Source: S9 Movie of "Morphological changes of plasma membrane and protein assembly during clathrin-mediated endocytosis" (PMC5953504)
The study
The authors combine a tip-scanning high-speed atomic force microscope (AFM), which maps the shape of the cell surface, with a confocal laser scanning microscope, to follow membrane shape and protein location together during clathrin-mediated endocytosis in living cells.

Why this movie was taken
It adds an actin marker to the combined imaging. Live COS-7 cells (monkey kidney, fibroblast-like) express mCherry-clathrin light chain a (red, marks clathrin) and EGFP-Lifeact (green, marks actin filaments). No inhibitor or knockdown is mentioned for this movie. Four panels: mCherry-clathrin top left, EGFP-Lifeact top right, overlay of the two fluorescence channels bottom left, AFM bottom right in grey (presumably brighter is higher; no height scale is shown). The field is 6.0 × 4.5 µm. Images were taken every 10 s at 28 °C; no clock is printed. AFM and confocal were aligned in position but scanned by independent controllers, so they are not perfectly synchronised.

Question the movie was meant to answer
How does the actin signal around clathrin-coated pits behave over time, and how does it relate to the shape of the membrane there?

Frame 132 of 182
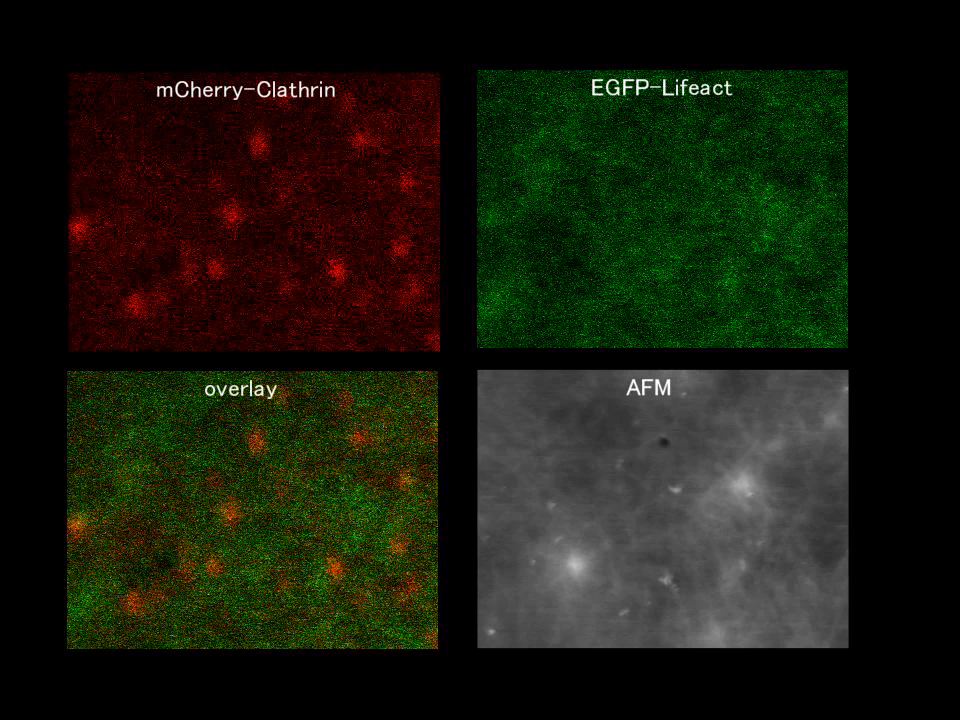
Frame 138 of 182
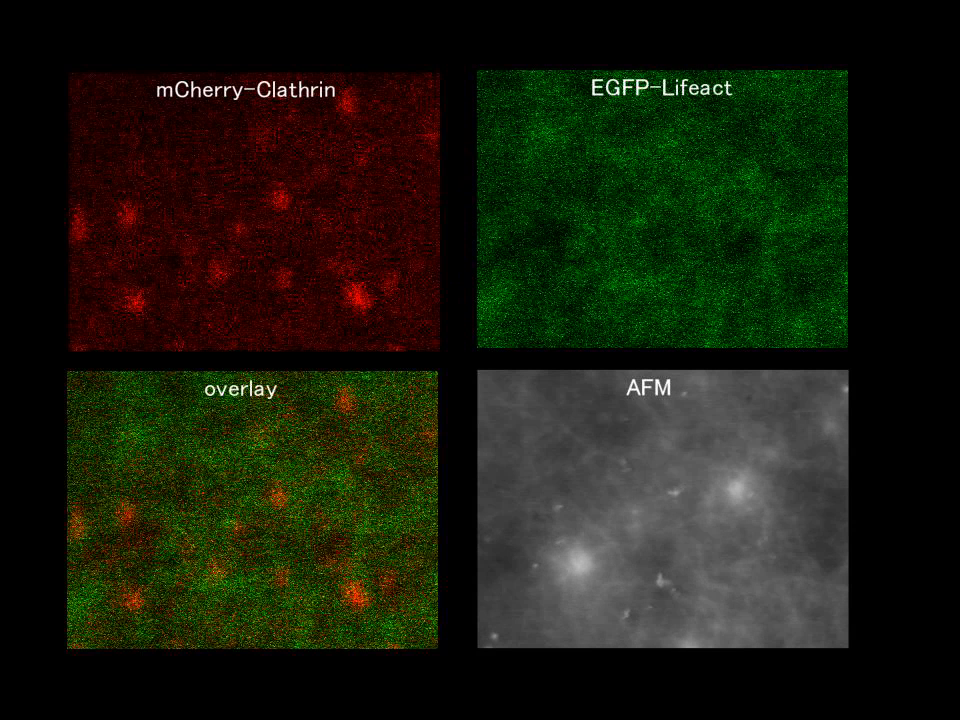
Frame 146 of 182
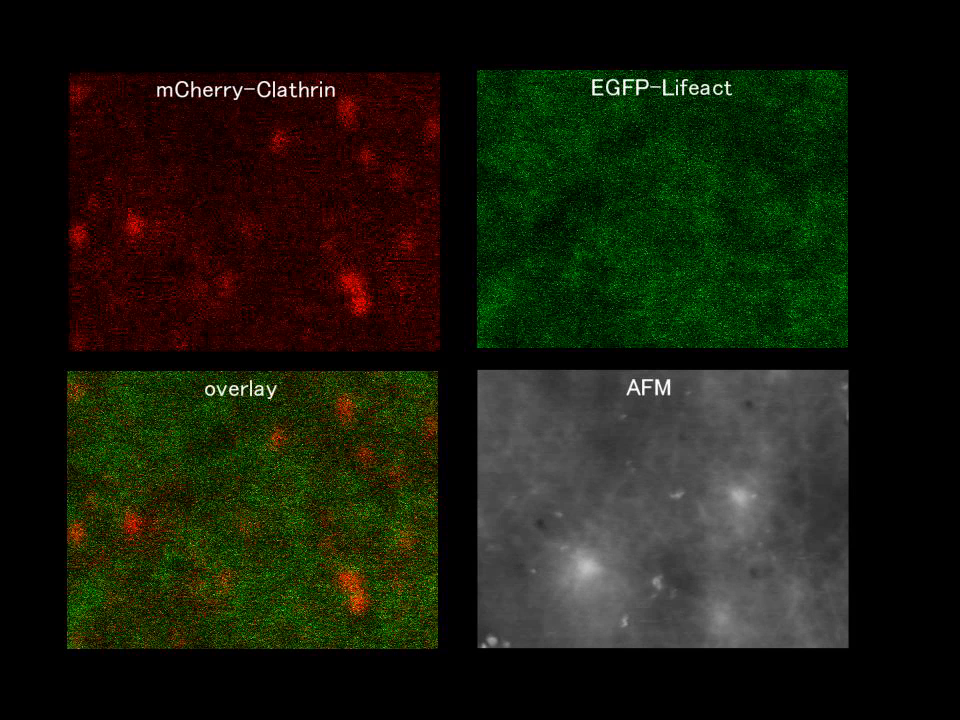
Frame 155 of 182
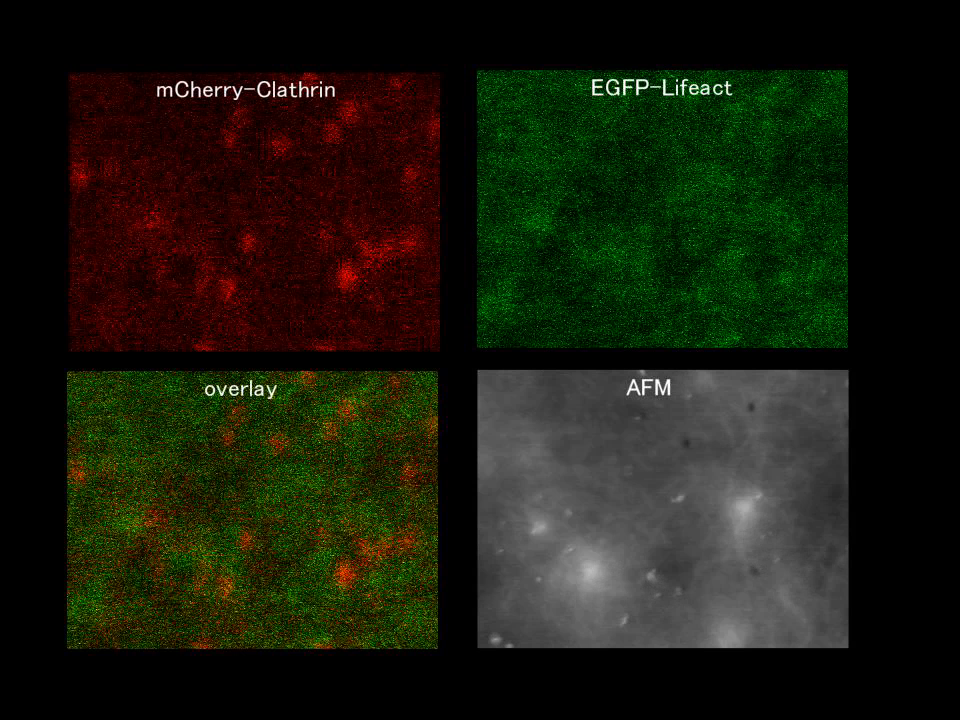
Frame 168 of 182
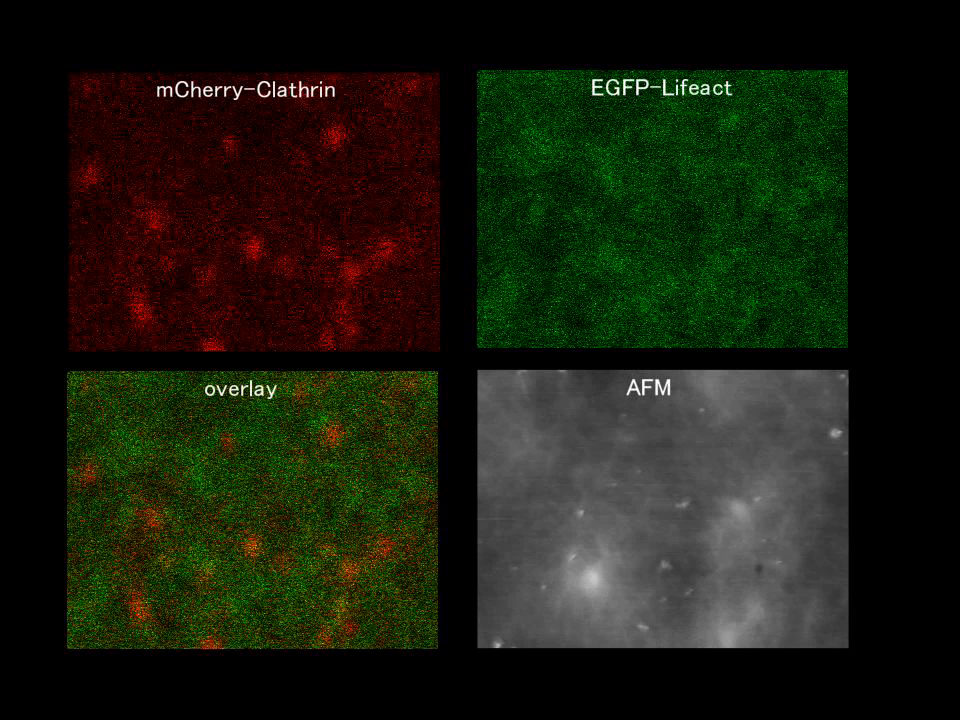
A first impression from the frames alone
Lifeact is slightly low at open pits, then rises as the swelling replaces the opening. Seen: at the clearest closures (upper edge near frame 136, left of the left bulge near frames 153-155, below right of centre near frame 175) Lifeact rises when the opening gives way to a swelling, while clathrin is still present or falling. The summary's average over 21 closures shows the same rise after closure and a slight deficit before it. Established elsewhere: branched actin often arrives late at mammalian pits. Less expected is the deficit, which may mean pits form in or create thin spots in the cortical mesh that refill at closure. A recovery of excluded cortex, rather than a new burst, could then explain part of the average rise.

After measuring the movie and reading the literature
Actin dips under open pits, surges at closure
While a clathrin-coated pit is open, the actin signal at it is on average about a tenth lower than around it, and as the pit closes and the membrane swells the signal rises above its earlier level for about a minute; the paper already reports both the dip and the surge.

Do coated pits sit in actin-poor patches that merely refill at closure, or is there a burst of new actin? The decisive tests, an Arp2/3 marker and Lifeact under an inhibitor, cannot be run on these movies. What follows is a pattern in 17 closures of one field; its cause is untested.

I found openings by a ring test on the AFM image and centred the measurement on clathrin, because the two images drift apart by more than a pit's width. Lifeact was lower than its surroundings while open in 15 of 17 pits (mean -11.6%) and rose after closure in 17 of 17 (mean +15.6%, above surroundings in 13). Shifted sites stayed flat. Both phases occurred in the same pit in 11 of 17, against 2.8 of 17 at control sites. Single pits are weak: only 2 of 17 exceed two standard deviations for both phases, and the upper-edge pit named by the reader has the burst but no dip.

The reader's interpretation is partly supported. The dip mostly forms with the pit: before opening the median was -0.1%, and the open level was lower in 10 of 11. The case is not closed, since the level just before coat onset was -3.6% (p = 0.08), and 110 clathrin-only onsets show a hint of the same. Refilling does not explain the whole rise, because the signal passed the pre-coat level in 10 of 11 and scaled with the swelling (rho 0.75). Four pits rose only to their surroundings or stayed below. Whether the dip is depolymerisation, as the authors say, or cytoplasm displaced by the pit cannot be told here.

Other results went against a simple story. Clathrin-only tracks show no burst at spot loss. The paper's rule that dips belong to high basal actin was not reproduced; dips were shallower there (rho 0.62). The rise from 59 s before closure was not seen; it is clear from 10 s.

No other movie carries Lifeact. Swelling alone is clear in S1, weak in S2, and absent on average under cytochalasin B in S8.

The paper reports both halves from this movie, and its Fig 7D appears to plot a dip before the burst. Electron microscopy elsewhere shows coat tops largely free of branched actin. What remains as new is a controlled count in one movie, so interest is low.

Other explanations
1. Recovery of excluded cortex only: rejected as the general account (post above pre in 10/11), but fits holes 0, 11, 41, 45. About 10% as the whole explanation.
2. Pre-existing thin spots: mostly not supported. Pre-opening median -0.1%; but just before coat onset -3.6% (p = 0.08), and open minus just-before-onset is only -4.6 points (11/14 lower, p = 0.10). 110 clathrin onsets: -1.2 +/- 1.1% at 150-250 s before, -2.5 +/- 1.3% just before, -5.7 +/- 1.0% after. The early test needed is therefore not decisive. About 25% as a real contributor.
3. Steric exclusion: a 150-200 nm pit displaces actin-containing cytoplasm inside the confocal spot, so no depolymerisation is needed. Rough inference, several per cent. Untested; about 50% as a main part of the dip.
4. Cross-talk, unmixing or energy transfer: the burst begins while clathrin is near maximum (red +146%, green +14% in the first frame after the last open one); dip depth does not follow clathrin (rho -0.13, p = 0.6). About 3%.
5. Swelling brings more cytoplasm into focus: may inflate the rise; untested. About 25% as a sizeable part.
6. Drift, bleaching, chance: controls flat. Rejected for the averages.

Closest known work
Nearest: PMC5953504 (source; passages and figures opened): same movie, same dip and burst. Left as new: only a pooled count with shifted-site controls, showing dip and rise together in 11/17 pits, and a later mean rise.
PMC9576739 (passages opened): platinum replica EM; branched actin at the perimeter of clathrin structures, largely absent from their apical surface. Same idea of an actin-poor coat top; no live time course of a dip.
PMC9217951 (passages opened): ARPC3 in iPSCs, asymmetric branched actin, preferentially at stalled sites; cortical actin named as a confounder. No dip in the passages read.
PMC10393992 (passages opened): same laboratory, CIP4 and asymmetric pit closing. No dip in the passages read.
PMC13200699 (passages opened): branched actin on apical pits seeds microvilli; related to swelling only.
PMC3323523, PMC6057269 (search openings only): late actin with dynamin; actin at the pit base.

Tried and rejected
First dark-spot detector: far too permissive, replaced by a ring test. Global red-green correlation: tiny, -0.03. Raw AFM position: biased by drift. Clathrin-only tracks aligned to loss: no burst seen; probably diluted by spots without a scorable closure, but it counts against generality. The paper's basal-level rule: ring brightness does not predict burst (rho 0.02), swelling (-0.37, p = 0.15) or change (-0.07); it predicts a shallower dip where actin is higher (rho 0.62, p = 0.009), opposite to the paper's rule. Pre-level versus burst or swelling: not significant, n = 11. The paper's rise from -59 s: not reproduced; from -60 to -20 s only one marginal frame (-50 s, +2.9 points, p = 0.04).

